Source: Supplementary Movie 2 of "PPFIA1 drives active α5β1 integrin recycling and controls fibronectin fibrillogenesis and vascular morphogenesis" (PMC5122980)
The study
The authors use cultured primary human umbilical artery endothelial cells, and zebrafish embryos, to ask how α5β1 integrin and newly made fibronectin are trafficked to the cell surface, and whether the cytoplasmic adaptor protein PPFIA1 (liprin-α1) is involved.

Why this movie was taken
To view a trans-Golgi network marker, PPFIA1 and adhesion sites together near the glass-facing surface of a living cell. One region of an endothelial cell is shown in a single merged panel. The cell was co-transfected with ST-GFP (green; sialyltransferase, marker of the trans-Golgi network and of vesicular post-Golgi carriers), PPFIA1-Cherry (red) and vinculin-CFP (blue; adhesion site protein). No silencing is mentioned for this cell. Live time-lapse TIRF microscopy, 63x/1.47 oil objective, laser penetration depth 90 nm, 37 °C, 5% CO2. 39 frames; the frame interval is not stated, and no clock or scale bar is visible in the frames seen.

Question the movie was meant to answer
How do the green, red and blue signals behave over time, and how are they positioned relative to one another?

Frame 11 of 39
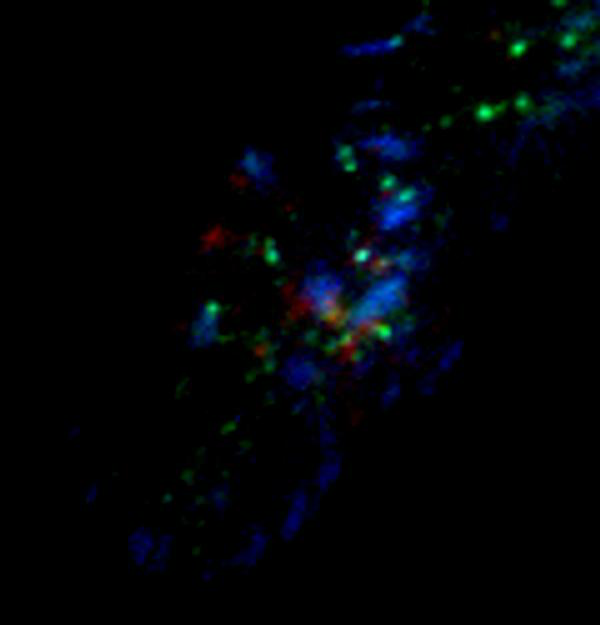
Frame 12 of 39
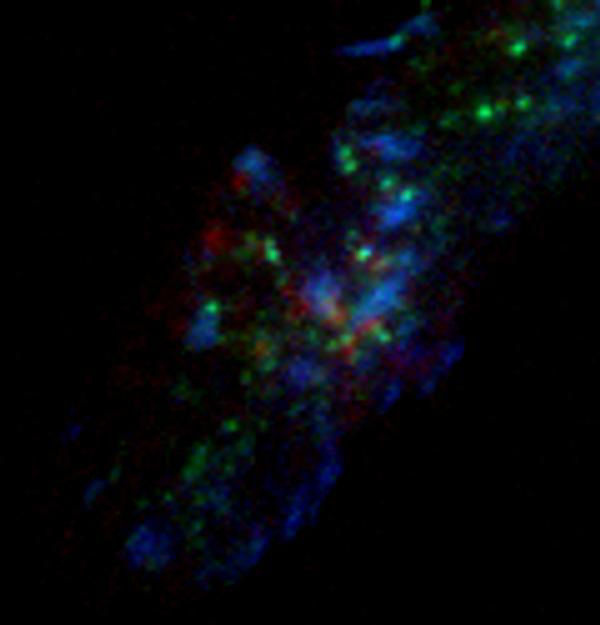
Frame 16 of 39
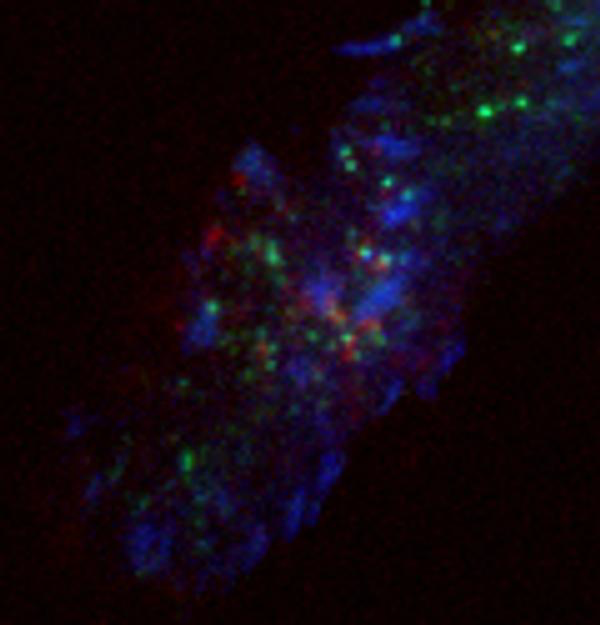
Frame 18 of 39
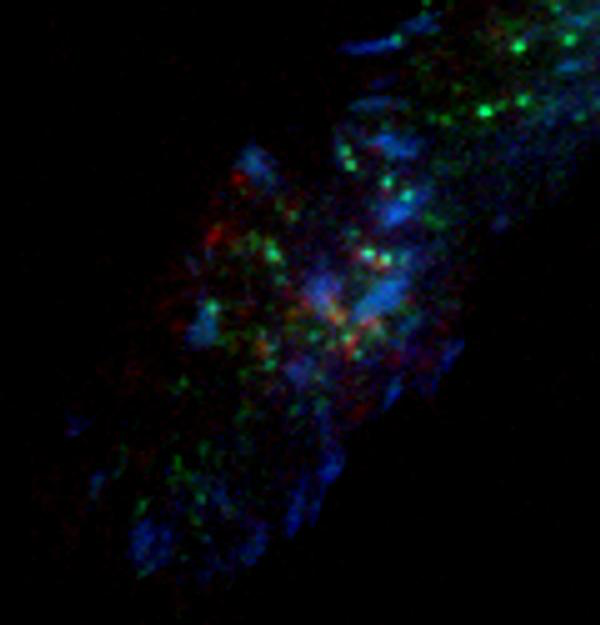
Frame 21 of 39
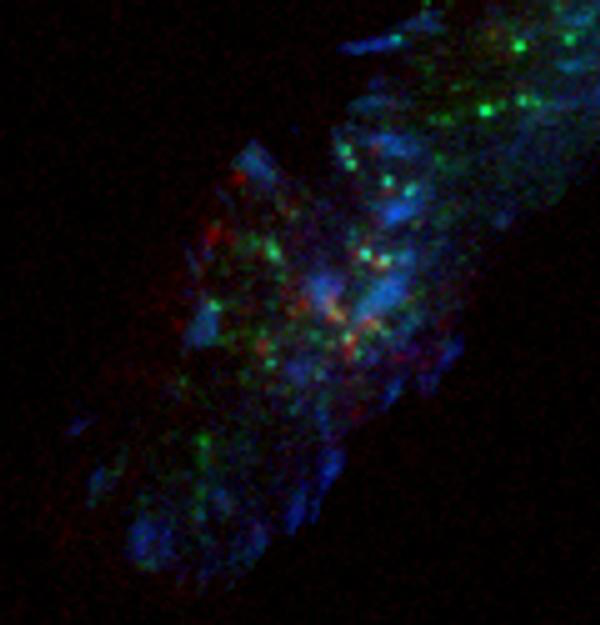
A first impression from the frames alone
One spot beside PPFIA1 and a stable adhesion repeatedly gains, holds and loses ST-GFP carriers. Seen: ST-GFP brightens here at about frames 10-11, dims at 12, is bright again at 14-15, drops at 16, flickers at 17-18, is weak to about 24, returns at 25-27, is compact and bright at 30-38 and is nearly gone at 39. Plaque and PPFIA1 strip stay in place, and nearby puncta do not follow the same time course, so display scaling alone does not explain it. Inference: this may be a cortical docking site or microtubule end that takes successive carriers, or one tethered carrier moving up and down in the evanescent field. Secretion hotspots beside focal adhesions are known in HeLa cells. Repeated use next to PPFIA1 would extend that idea, but PPFIA1 has not been shown to cause it here.

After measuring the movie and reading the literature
Golgi carriers come and go beside one adhesion
In one cell, over about 85 seconds, a Golgi-derived carrier signal twice brightens and fades within about a micrometre of the same PPFIA1-rich adhesion edge; the paper already shows the first visit, and the movie cannot tell two carriers from one that dips out of view.

What cannot be tested comes first. There is one cell with PPFIA1, no silenced-cell movie, no microtubule label and no fusion reporter. Nothing here shows that PPFIA1 holds carriers.

What is seen is modest. At the lower edge of the large vinculin plaque, next to a PPFIA1 strip, green carrier signal brightens twice: frames 10-17 and about 25-38, with a weak interval at 18-24 and near loss at 39. Two independent normalisations keep this gap. They do not keep every detail: the fall at frame 16 is partly a contrast change, and the dip at frame 12 is an elongated, moving spot with undiminished light.

It is not one fixed spot. Both episodes begin near the same point, then the first carrier shifts away from the plaque and the second along its edge, finishing about 1.3 um apart, roughly two spot widths. A small disk at either resting place records one episode. A dimmer carrier already wanders here in frames 2-8.

Fig. 5c shows the same cell and place: a carrier arrives in panels matching frames 1-4 and is shown again at frame 14, with residence of at least 12 s. The first episode is therefore published. The second is absent from the figures and passages I examined, including Supplementary Fig. 6.

One carrier or two is undecided. The first episode carries about twice the light, but 10 of 12 static puncta also dimmed over those frames, one of them as much. Faint signal between episodes and gradual brightening suit one carrier moving in depth. At about 2.2 s per frame, an interval inferred from the figure, identity cannot be followed.

Is revisiting special? In Movie 1, after drift correction, 9.8% of visited positions near adhesions and 7.9% farther away were revisited, with two of six windows reversed. So revisiting is ordinary there. In Movie 2, six of seven revisited objects lie near PPFIA1, against nine of 17 visited objects. That is suggestive but small, from one cell, and not independent.

The nearest opened paper, on HeLa cells, reports secretion zones beside adhesions and tracks reused by distinct carriers. A review places liprin-alpha1, which is PPFIA1, in the cortical complex where Rab6 vesicles stop and fuse. What remains new is one second visit beside a PPFIA1 strip in one endothelial cell. I rate it a minor new case of a known behaviour.

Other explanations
These are narrower readings, partly inside the best explanation; probabilities overlap and do not sum to 1.
1. One carrier changing depth (about 0.4). For: weak signal through frames 18-24, shared start point, gradual return. Against: it moves more than 1 um, so is not simply tethered.
2. A dedicated docking point or microtubule end taking successive carriers (about 0.12). For: shared start point near (387,328), next to liprin-alpha1; 6 of 7 revisited objects near PPFIA1. Against: only two episodes, different resting places, common revisiting in Movie 1 with little difference near and far, flux no longer separates carriers.
3. Fusion ends an episode (about 0.1). Against: 0 of 3 loss events showed a spreading ring; at 38-39 the rings rose only with general background. Weak test at about 2.2 s per frame.
4. Display scaling, drift or compression as the whole cause (about 0.05). Against: the 18-24 gap survives registration and two normalisations. Scaling does affect frames 11/12, 16 and 31.
5. Bleed-through: a small constant green signal at (376,326) sits on the red strip and may be bleed or real overlap; it is separate from the mobile spot.

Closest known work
Nearest: PMC6605799 (Fourriere 2019; opened by passage). TIRF in HeLa: exocytosis is frequent in zones near focal adhesions and silent elsewhere, and tracks are used several times by distinct carriers. Same kind, better measured. Differs: HeLa, RAB6/ELKS, no PPFIA1.
- PMC5122980 (source; opened): same cell, same place, first visit only.
- PMC5399970 (review; opened by passage): Rab6A vesicles immobilise and fuse at adhesion-associated cortical sites; liprin-alpha1 belongs to that complex.
- PMC6070338 (opened by passage): counts Rab6 carriers arriving at adhesions by TIRF in HeLa; no PPFIA1.
- PMC7710357 (opened by passage): vesicle docking and fusion in TIRF; no adhesion recurrence in the passages read.
- PMC8918791 (search opening only): liprins and KANK1 at insulin secretion sites near adhesions.
Left as new: one second episode beside a PPFIA1 strip in one endothelial cell.

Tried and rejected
- Two carriers by flux: withdrawn. Site ratio about 2.1; static puncta 0.90-2.19, 10 of 12 above 1.
- Loss at frame 12: rejected, flux kept.
- Sharp loss at frame 16: weakened by plaque normalisation (54 at 16, 55 at 17); the gap is firm only at 18-24.
- One fixed spot: rejected at both resting places with a 4-px disk; a narrow overlap point remains.
- Fusion spread: 0 of 3 losses, weak test.
- Recurrence special to adhesions, Movie 2: 28 of 557 visited positions near plaque, 2 of 61 far; not informative.
- Recurrence special to adhesions, Movie 1: first run without drift correction, rerun with it (drift up to about 4 px per window): 9.8% near, 7.9% far, mixed by window.
- Recurrence near PPFIA1: 6 of 7 objects, too few and not independent.
- Drift alone and scaling alone: rejected.

